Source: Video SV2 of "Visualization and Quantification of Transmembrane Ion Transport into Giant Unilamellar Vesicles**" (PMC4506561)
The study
The authors test whether ion transport by a small synthetic molecule can be followed in individual giant unilamellar vesicles (GUVs). These are cell-free lipid vesicles (POPC and cholesterol, 7:3) grown on a hydrogel. The molecule is bis(thioureido)decalin 1, a candidate chloride/nitrate exchanger built into the membrane at 0, 0.01, 0.04 or 0.1 mol % of total lipid.

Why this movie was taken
It is one of a dose series, most likely 0.01 mol % transporter. Green is lucigenin, a dye enclosed in the vesicle interior whose fluorescence is quenched by chloride; the membrane is not labelled. Single-panel confocal time lapse, 488 nm excitation. Inside and outside both contain 225 mM NaNO3. In this protocol NaCl (about 50 mM final, outside) is added by microsyringe 30–60 s into imaging. No clock or scale bar is printed; frame interval and scale are not stated.

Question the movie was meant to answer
Does the lucigenin signal of individual vesicles change after NaCl is added outside, how fast, and alike in all vesicles?

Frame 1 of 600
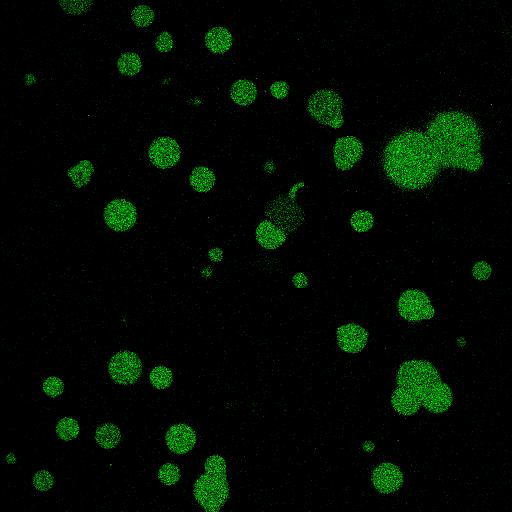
Each sphere is a cell-free giant vesicle whose POPC and cholesterol membrane encloses 225 mM NaNO3 and lucigenin. Chloride ions quench the excited dye by colliding with it, so the signal from a vesicle falls as chloride enters, without the dye having to leave. A bare bilayer of this kind lets chloride through very slowly. The decalin in the membrane should bind an anion through its thiourea N–H groups, carry it across the lipid and return with another. Once NaCl is added outside, chloride could therefore move in down its gradient while nitrate moves out, keeping charge balanced with no sodium crossing.

The vesicles now appear loaded and unquenched, as expected before NaCl arrives. Lucigenin fills their lumens fairly evenly and the surrounding solution is dark, so most membranes are sealed and little free dye remains outside. Many vesicles are round and single, while others adhere in clusters or carry buds. One large vesicle, touching a bright neighbour and a short tubule, is much dimmer; it probably trapped less dye or leaked some earlier, though it may lie partly out of focus. Since starting brightness differs, each vesicle's transport has to be judged against its own initial signal, and dye leakage or bleaching could also lower it.

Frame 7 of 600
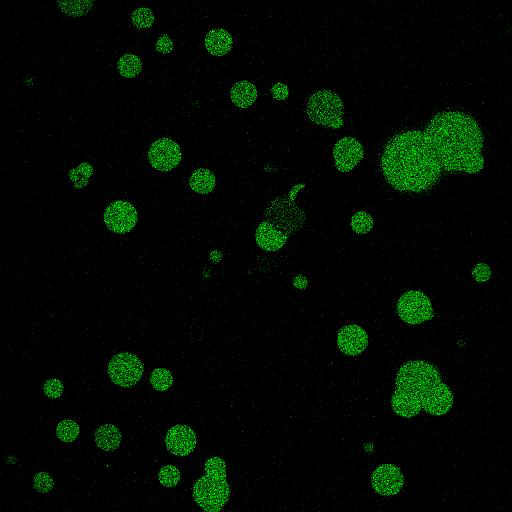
The vesicles still hold their lucigenin with no sign of quenching: the larger lumens stay about as bright as at the start, and the outside solution remains dark. Chloride has therefore not visibly entered, most likely because NaCl has not yet been added, though slow entry too small to see can't be excluded.

Only the smallest vesicles have faded, several almost to nothing, while the big ones show equal or slightly wider cross-sections. Fast transport could in principle hit small vesicles first, since they have more membrane per volume. Here, though, a slight upward focus shift fits better: small vesicles resting low would drop out of the optical section while large ones are cut nearer their equators. Their loss should not be counted as transport.

The dim vesicle stays dim at a similar size, which favours low dye content over poor focus. Its bright neighbour keeps its dye, so their lumens are probably not freely connected.

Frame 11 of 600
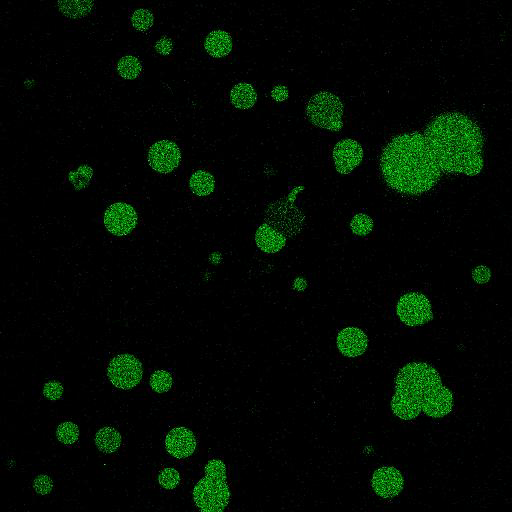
The vesicles keep their lucigenin and show no clear quenching, so no measurable chloride entry has begun. Any dimming since the last note is slight and within the frame-to-frame noise; a small loss shared by vesicles of all sizes could equally be early bleaching. Most likely NaCl has still not reached them.

The whole population has moved a short distance together, with neighbours keeping their spacing and the clusters their shape. That fits drift of the chamber or stage better than flow past loose vesicles, which would probably carry small and large ones at different speeds. The vesicles therefore seem to rest on, or adhere to, the surface below, so each can be followed individually once salt arrives.

The dim vesicle stays dim beside its bright neighbour and tubule, again suggesting no rapid dye exchange between them. The dark surroundings likewise give no sign of bursting or large-scale leakage.

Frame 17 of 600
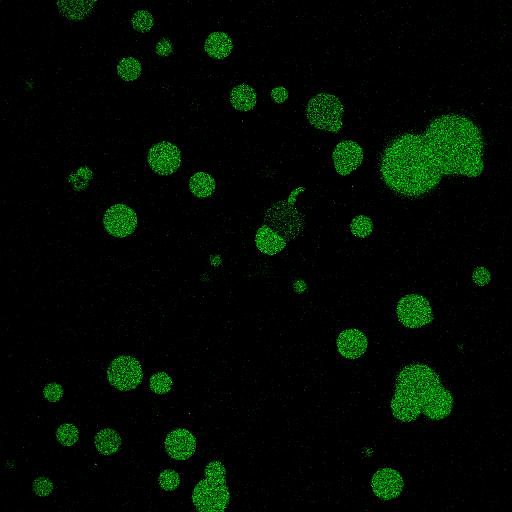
The vesicles remain in their unquenched baseline state: large and small lumens keep their lucigenin signal to within frame-to-frame noise, so there is still no measurable chloride entry. Their outlines add a second clue. Extra NaCl outside would probably make the solution hypertonic and draw water out, leaving membranes slack, yet the round vesicles stay round and similar in size. Both observations fit salt not having arrived, although osmotic shape changes could be slow or too small to see.

The dim vesicle and its bright neighbour still meet at a sharp, flattened boundary with the same step in dye signal. They are probably adhering through intact bilayers, which would keep the large lucigenin cation from crossing. The budded vesicle above and the small irregular cluster vary in outline only slightly, perhaps through membrane fluctuation or a minor focus change, so neither shows rupture or transport.

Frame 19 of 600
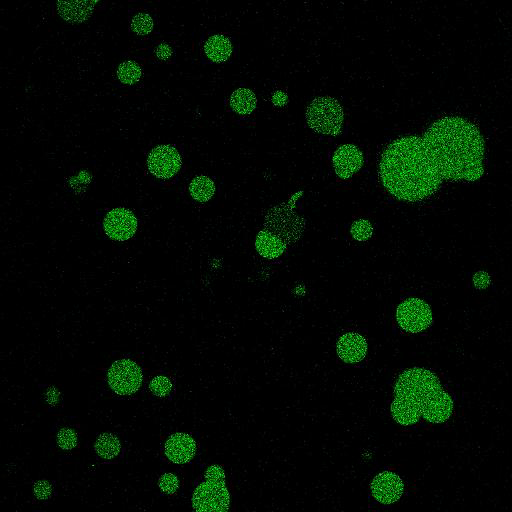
The vesicles still show no chloride entry: lucigenin in the larger lumens stays near its earlier level, and their membranes remain round with no sign of water loss. The change is again among the smallest vesicles. One small vesicle near the lower-left group fades sharply, and others, along with the small irregular cluster, weaken, while the largest lobe of the big cluster broadens slightly.

The buds help separate focus from transport. The round vesicle above the three-lobed cluster loses its small side bump, yet its main lumen keeps its dye. Rapid chloride entry would dim a lumen, not smooth its outline, so the optical section has probably risen past low-lying buds and small vesicles. Bud retraction can't be excluded for that one vesicle.

All vesicles also shift together, keeping their spacing, so the chamber or stage is probably still moving. Whether the microsyringe caused this can't be told here.

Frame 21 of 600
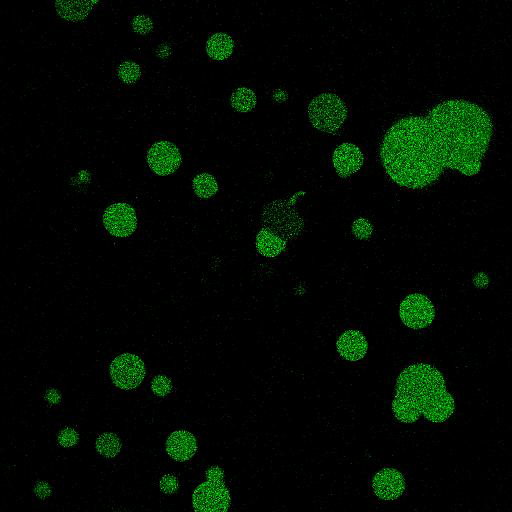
The vesicles are being carried unequally, which points to liquid moving past them rather than to chloride entering. The small ones stay almost in place, many mid-sized ones move slightly, and the two large adhering lobes travel several times farther in the same direction. Near a surface, liquid usually flows faster with height, so tall vesicles would be dragged more, while adhesion may hold others, such as the three-lobed cluster. Up to frame 19 isolated vesicles had shifted together, so this unequal movement is new. The flow could come from the NaCl injection, but that is a guess.

The large lobes also widen in section while the smallest vesicles fade further, so the optical section is probably still rising. The wider lobes and round outlines give no sign of osmotic shrinkage. Larger lumens keep most of their lucigenin signal; any slight dimming is within noise. Rapid chloride/nitrate exchange across the population is therefore not yet evident, though small vesicles cannot be judged fairly here.

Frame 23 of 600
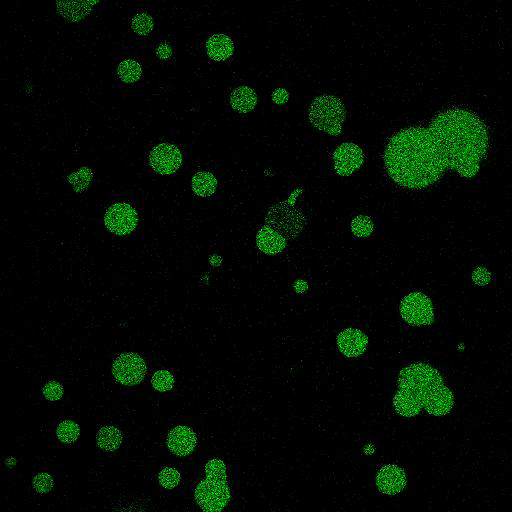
The small vesicles have kept their lucigenin all along, so their earlier fading was neither chloride quenching nor dye loss. Several near the dim vesicle return from almost nothing, and the irregular cluster and low-lying buds reappear, while the two large adhering lobes narrow. The optical section has evidently moved back down, cutting small vesicles nearer their middles and large ones below their widest level. Osmotic water loss alone could narrow the lobes but would not restore the small vesicles.

The bud beside the round vesicle near the lobes is visible again, making true retraction unlikely.

Two kinds of movement now seem to be mixed. Vesicles lower in the field shift together whatever their size while upper ones barely move, which fits chamber or stage motion during scanning. The large pair, however, stays displaced from its isolated neighbours even as focus returns, so liquid movement probably did push these tall, loosely held vesicles. A salt injection could cause both, but nothing here shows the salt itself.

Larger lumens show no clear quenching, so chloride entry is still not detectable.

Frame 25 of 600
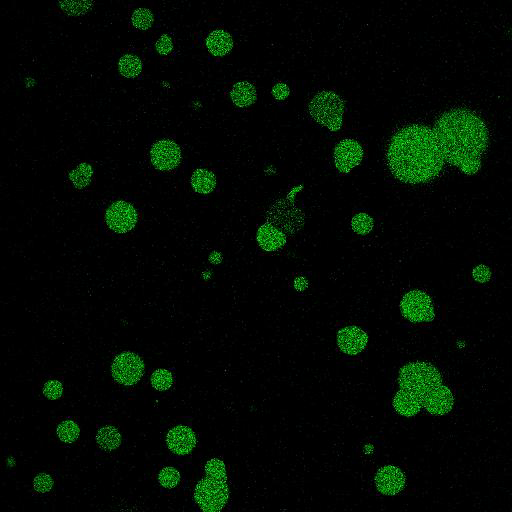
The mid-sized vesicles are beginning to narrow while keeping their dye brightness, which looks like the start of osmotic water loss. Isolated lumens of this size are now about 4–5% narrower than at baseline. The smallest vesicles remain sharp and hold their width, so a focus change probably still contributes. Signal per area in most lumens is unchanged, so chloride has not yet visibly quenched the lucigenin. NaCl outside would draw water out through the bilayer before much chloride had crossed, so this order fits salt having just arrived, though no frame shows it arriving.

The two large lobes also narrow, and a deeper cleft opens between them, which suggests two adhering vesicles, though a shared neck at another height can't be excluded.

Upper vesicles shift in one step and stop, while lower ones, which moved earlier, stay put, as expected for a chamber or stage jolt caught partway through a scan.

The tubule touching the dim vesicle stays much brighter than its lumen. An open connection would probably let lucigenin even out, so the tubule is likely a separate, elongated compartment adhering to it.

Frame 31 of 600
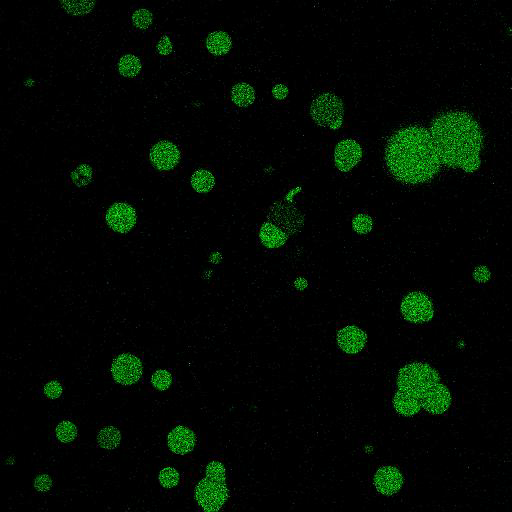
The vesicles are losing water, and the first chloride quenching has probably begun. Isolated vesicles have narrowed to about 91% of their starting diameter, and sizes differing by half shrink by nearly the same fraction, which a focus change would not do. Water leaving a sealed vesicle should concentrate its lucigenin and brighten it. Most lumens instead stay level, and several in the upper field and the pale vesicle of the lower-left group are already about 5–15% duller, so quenching is probably offsetting the concentration. The onset follows the jolt by only a few frames, which makes salt addition its likely cause. Bleaching fits poorly, since the same vesicles lost no signal under the same illumination before frame 20.

The rear lobe of the large pair edges toward its partner and then nearly stops, while isolated vesicles close by barely move. These tall, loosely held vesicles are probably still drifting in weak liquid movement, although their own shrinkage could pull their edges inward.

The step in dye signal between the dim vesicle and its bright neighbour persists, so their contact has not opened a path between lumens.

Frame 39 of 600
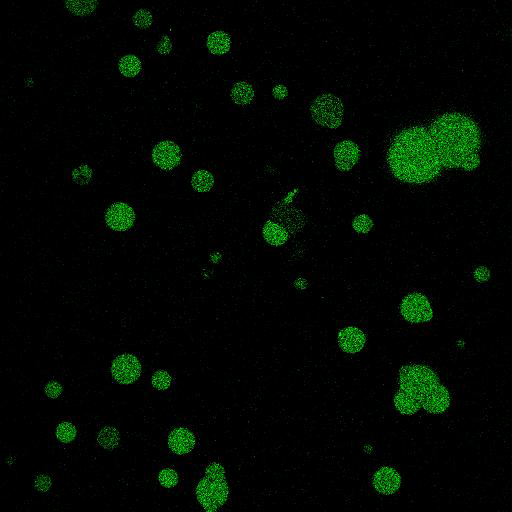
Chloride is now entering many vesicles while they go on shrinking. Isolated vesicles have narrowed to about 87% of their starting diameter, so water loss continues and should concentrate the trapped lucigenin. Most lumens are nevertheless level or slightly duller, and the total signal of the field has fallen to about three quarters of baseline. The loss is uneven. The pale vesicle of the lower-left group keeps about 60% of its brightness per area and several small vesicles about 75–85%, while three small round vesicles and the two large lobes are as bright as before or slightly brighter. In those bright ones concentration of the dye seems to outrun quenching.

Small vesicles expose more membrane per volume, so exchange through the membrane should dim them first, as most of them do. Their closeness to the edge of the optical section could exaggerate this.

The vesicle above the three-lobed cluster shows a clearer corner on one side. It may be a small adhering vesicle, or slack membrane freed as water leaves.

The dim vesicle's bright neighbour shifts slightly inward, yet their dye contrast persists, so their lumens still appear separate.

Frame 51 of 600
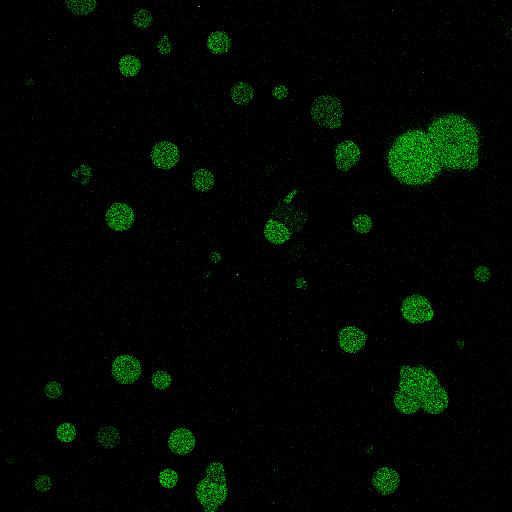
Chloride quenching is now clear in most vesicles: the typical lumen has fallen to about 80% of its starting brightness in spite of the dye being concentrated by water loss. Diameters are near 85% of baseline and have almost stopped shrinking, so osmotic adjustment is nearly complete while the fluorescence keeps falling. Bleaching is a poor explanation. It would have shown before frame 20, when the same illumination cost no measurable signal, and it would not spare some vesicles. The two large lobes and three small round vesicles still hold roughly their full brightness, while the fastest have lost about half. In a companion recording where most lumens dim little, probably the transporter-free control, vesicles shrink by a similar amount, so water loss alone does not cause this dimming.

A thin dark seam shows between the large lobes, and the front one is now clearly brighter than the rear. This strengthens the view that they are two adhering vesicles with separate lumens.

The cornered vesicle's bulge sharpens into a small bright knob, and a faint dark spot starts to show in the rear lobe. Membrane made slack by shrinkage could produce either, but a structure already there could also have come into the section.

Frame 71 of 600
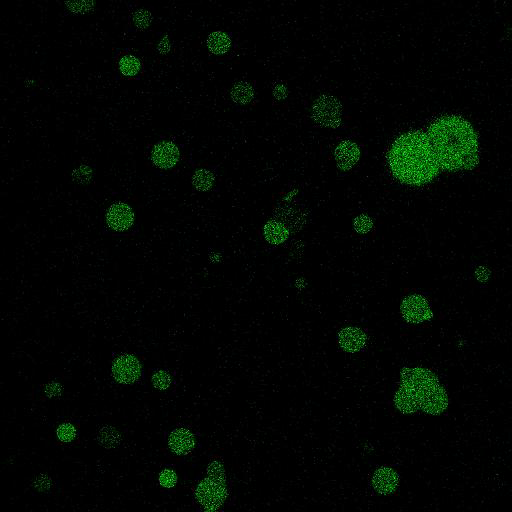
Chloride keeps entering, and the vesicles separate further by rate. The typical lumen is down to about 60% of its starting brightness, while the three small round vesicles and the front lobe still hold almost all of theirs and the pale vesicle of the lower-left group keeps under a third. Since each is compared with its own start, unequal dye loading can't explain this, and uniform bleaching would take a similar fraction from all. Differences in membrane area per volume, transporter content or number of bilayers could. Shrinkage has stopped, with diameters near 86% of baseline, so the vesicles have probably come to osmotic balance with the saltier solution.

The knob on the cornered vesicle now stands out because it keeps its dye signal while the body dims. A small dark spot inside the rear lobe becomes distinct, probably a dye-free inner vesicle or an inward fold holding outside solution. Other giant vesicles form inward spherical buds when water is drawn out of them (PMC10859933), and this spot emerges soon after the shrinkage, so an osmotic fold is plausible. Movement of an existing structure into the section remains possible.

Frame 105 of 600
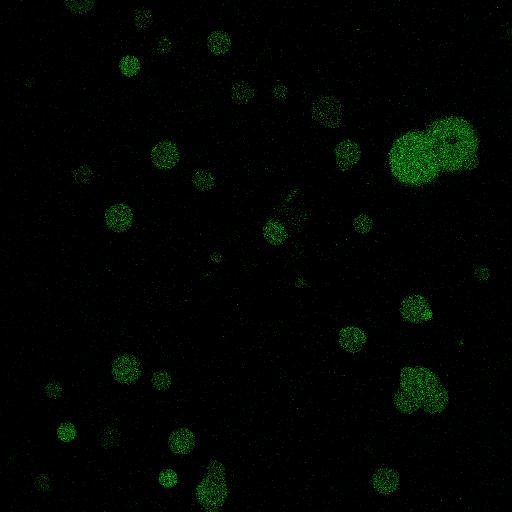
Chloride entry continues, and the typical lumen now keeps about 43% of its starting brightness. Positions and cross-sections barely change, so neither focus nor further shrinkage explains the decline. Among the other vesicles the smaller ones have generally dimmed faster: the large pair retains 70–80%, most mid-sized lumens 40–55% and many small ones 25–30%. That is the trend expected when an ion crosses the membrane and fills a volume, and bleaching would not depend on vesicle size.

Three small round vesicles break the trend, still holding about 75–85%. Differing dye loads can't account for that, because each is judged against its own start. Extra bilayers or little transporter could. In companion recordings with a membrane label, vesicles with strong membrane signal also tend to keep more lucigenin signal, which favours extra bilayers.

The cornered vesicle's knob now clearly outshines its main lumen. An open neck should let dye and chloride even out, so the knob is probably a separate compartment adhering to it, or a bud whose neck has closed. The dark spot stays put within the rear lobe, favouring an anchored inner compartment or fold over a freely drifting one.

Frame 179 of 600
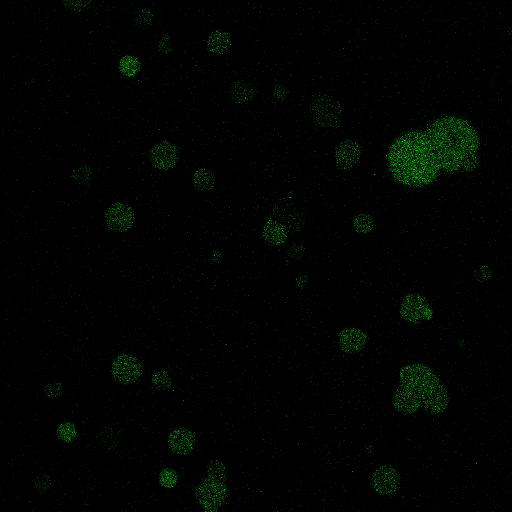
Chloride entry is slowing: the typical lumen falls from about 43% to 27% of its starting brightness over this long stretch, without an abrupt phase. The large lobes and the three small bright vesicles dim clearly as well, to about 50–60%, so they are slow rather than closed to chloride. Outlines hold steady, so bursting is an unlikely cause. Part of the slowing belongs to the dye: with collisional quenching the inverse of brightness follows chloride, and that inverse is still rising steadily. Bleaching may add a little by now, but it can't have made the earlier fast and size-dependent fall.

The rear lobe's dark spot stays in the same place but grows fainter, hard to see in any one frame against the dimmer lumen. An inner compartment or fold anchored there still fits. Its lower contrast may mean that it is relaxing or slipping out of the section.

The cornered vesicle's knob still outshines its body by about 1.4 times, so the two have not mixed. The tubule nearly disappears beside the still-visible dim vesicle; faster quenching in so thin a compartment is possible, but a small tilt or height change would look the same.

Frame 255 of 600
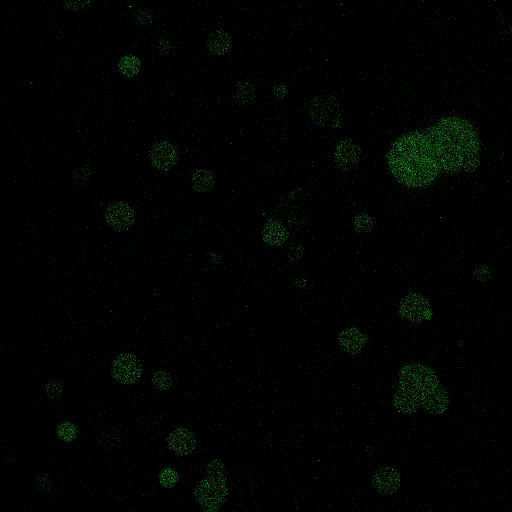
Chloride entry has become slow, with the typical lumen easing from about 27% to 21% of its starting brightness. The large pair and the three small bright vesicles fall from roughly 50–60% to 40–50%, so the gap between slow and fast vesicles is beginning to close as the fast ones near their limit. Cross-sections change little and the outlines persist, so the signal is probably falling inside intact vesicles.

The curve's end is set by exchange. One-for-one chloride/nitrate exchange should stop when the anion ratios match. With about 50 mM NaCl added, that is near 41 mM chloride inside at unchanged volume, or closer to 50 mM once water loss has concentrated the contents. Quenching should then plateau with some signal left, whereas bleaching would continue with illumination.

The knob on the cornered vesicle stays about 1.4 times as bright as its main lumen. The dark spot in the rear lobe is now faint. The dim vesicle is close to background, yet its neighbour keeps a distinct signal, so their lumens still appear separate. With little dye to begin with, the dim vesicle is now a poor reporter of transport.

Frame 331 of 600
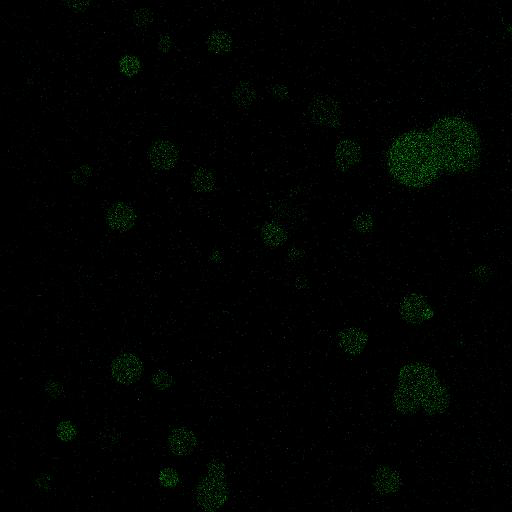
The vesicles lose only a little more lucigenin signal over this long stretch, the typical lumen easing from about 21% to 17% of its start, so any chloride entry is now slow. Part of even this is not chemical: lumens and empty solution dim together in a single step near frame 295, by about 5–8%, which must be the microscope. Positions and outlines hold steady, again arguing against rupture. Collisional quenching yields less signal loss per added chloride ion as the dye dims, so a true plateau can't be claimed.

The brightness ranking survives, but for different reasons. The front and rear lobes keep similar fractions of their own starting signal, about a third each, so most of the difference between them was there from the start. The three small bright vesicles began no brighter than their neighbours yet keep more than twice the fraction, so their lead reflects slower or incomplete quenching.

The dark spot in the rear lobe is now lost in the noise. The dim vesicle and its tubule hover near detector noise, and their flicker says nothing about transport.

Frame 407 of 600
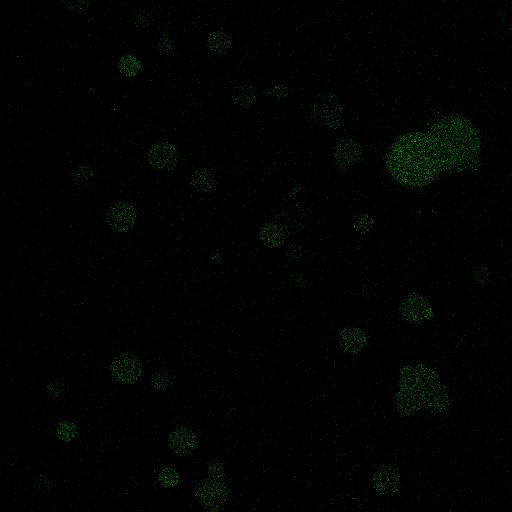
Most vesicles dim only slightly more, with the typical lumen near 16% of its start, so net chloride entry is now very slow. The slower ones still have farther to go: the large lobes and the three small bright vesicles lose around a tenth of their remaining signal. Outlines and positions mostly hold steady.

The pale vesicle of the lower-left group is an exception. It has dimmed faster than the others since early on, and toward the end of this stretch its remaining signal drops further while its neighbours stay level. It may be losing dye through a leak, or detaching from the surface.

The tubule beside the dim vesicle becomes faintly visible at times, so it still holds some dye. The knob on the cornered vesicle, averaged over its frame-to-frame noise, remains brighter than the body.

If transporter is present at the inferred 0.01 mol %, a vesicle 10 µm across, an assumed size, would carry roughly 100,000 molecules. Chance variation in number would then be well under 1%. Unequal transporter content would therefore require uneven mixing during vesicle growth; extra bilayers are a simpler explanation for the few slow vesicles.

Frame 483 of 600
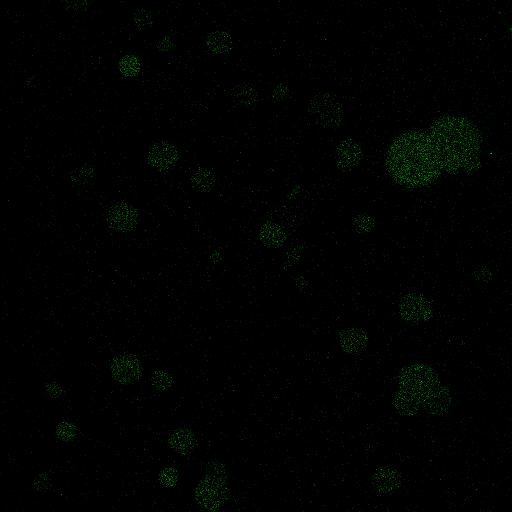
Most vesicles have nearly stopped changing, at about 15% of their starting brightness, so any further chloride entry or bleaching is now very slow. The slower vesicles still dim: both large lobes and the three small bright ones lose roughly a tenth of their remaining signal. The front and rear lobes fade by almost the same fraction, so the contrast between them is essentially unchanged and nothing suggests dye passing from one to the other.

The pale vesicle of the lower-left group disappears. Its last signal runs down to background over a few tens of frames, without a flash or debris, while the vesicles around it persist. That pace fits dye leaking through a membrane defect, or the vesicle lifting out of the optical section, better than a sudden burst. It shows that not every loss here is quenching.

The near-standstill of the fast vesicles is compatible with exchange approaching its limit. The slower ones would then still be approaching it, which is why their brightness keeps converging toward the rest.

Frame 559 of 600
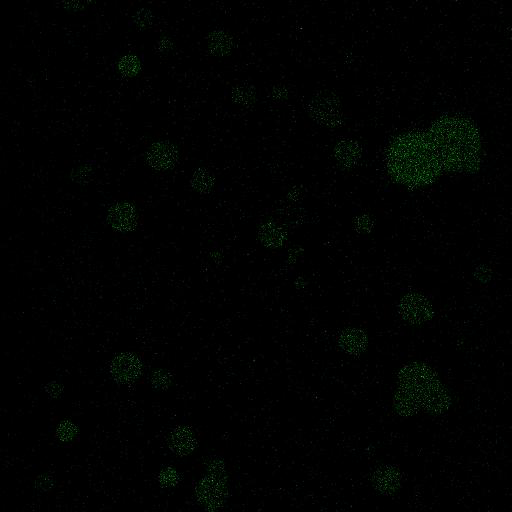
The vesicles are close to a standstill: most isolated lumens and the three-lobed cluster show only a slight fall in lucigenin signal beyond frame-to-frame noise, so further net chloride entry or bleaching must be very slow. Nearly all lumens still stand out from the dark solution, so they still enclose dye; only the pale vesicle of the lower-left group is gone.

The front lobe of the large pair still outshines its rear partner, and both fade by the same small fraction, less than a tenth. Their lumens therefore appear to remain separate.

A near-flat signal doesn't show that exchange has reached its limit. Lucigenin is least responsive once already quenched, so continuing slow entry would be hard to see, and at this pace slow bleaching could supply the whole remaining drift. Testing for a true endpoint would need a chloride calibration in the same nitrate solution, or lysis of the vesicles to expose all the dye to external chloride, alongside a bleaching control.

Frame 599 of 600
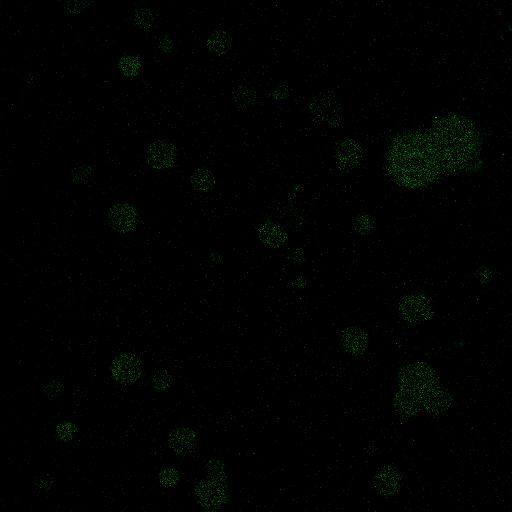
The vesicles end the recording near a standstill, with typical lumens at about 14% of their starting brightness and the large lobes and three small round vesicles at 22–29%. The front lobe still outshines its rear partner, and the cornered vesicle's knob is still slightly brighter than its body. Any further net chloride entry or bleaching is therefore too slow to see here.

Over the whole movie the vesicles held a flat baseline, were jolted, shrank within about 25 frames and then dimmed, fastest at first. Chloride/nitrate exchange explains this order well: osmotic water loss reports salt outside, and quenching follows at rates that differ between vesicles and mostly fall with size. Bleaching can't explain the sudden onset or the unequal fractions, though it may contribute to the slow tail. Whether the transporter carries the chloride still rests on comparison with vesicles lacking it.

Diameters have crept back from about 86% to 93% of baseline. Local salt thinning out as the injected solution mixes could do this, since 50 mM NaCl should ideally shrink a sphere's diameter by only about 6%; slow salt entry could too.

The dark surroundings are weak evidence against leakage, because escaped lucigenin would be diluted and quenched. Steady outlines argue against bursting, but slow dye leakage stays possible.

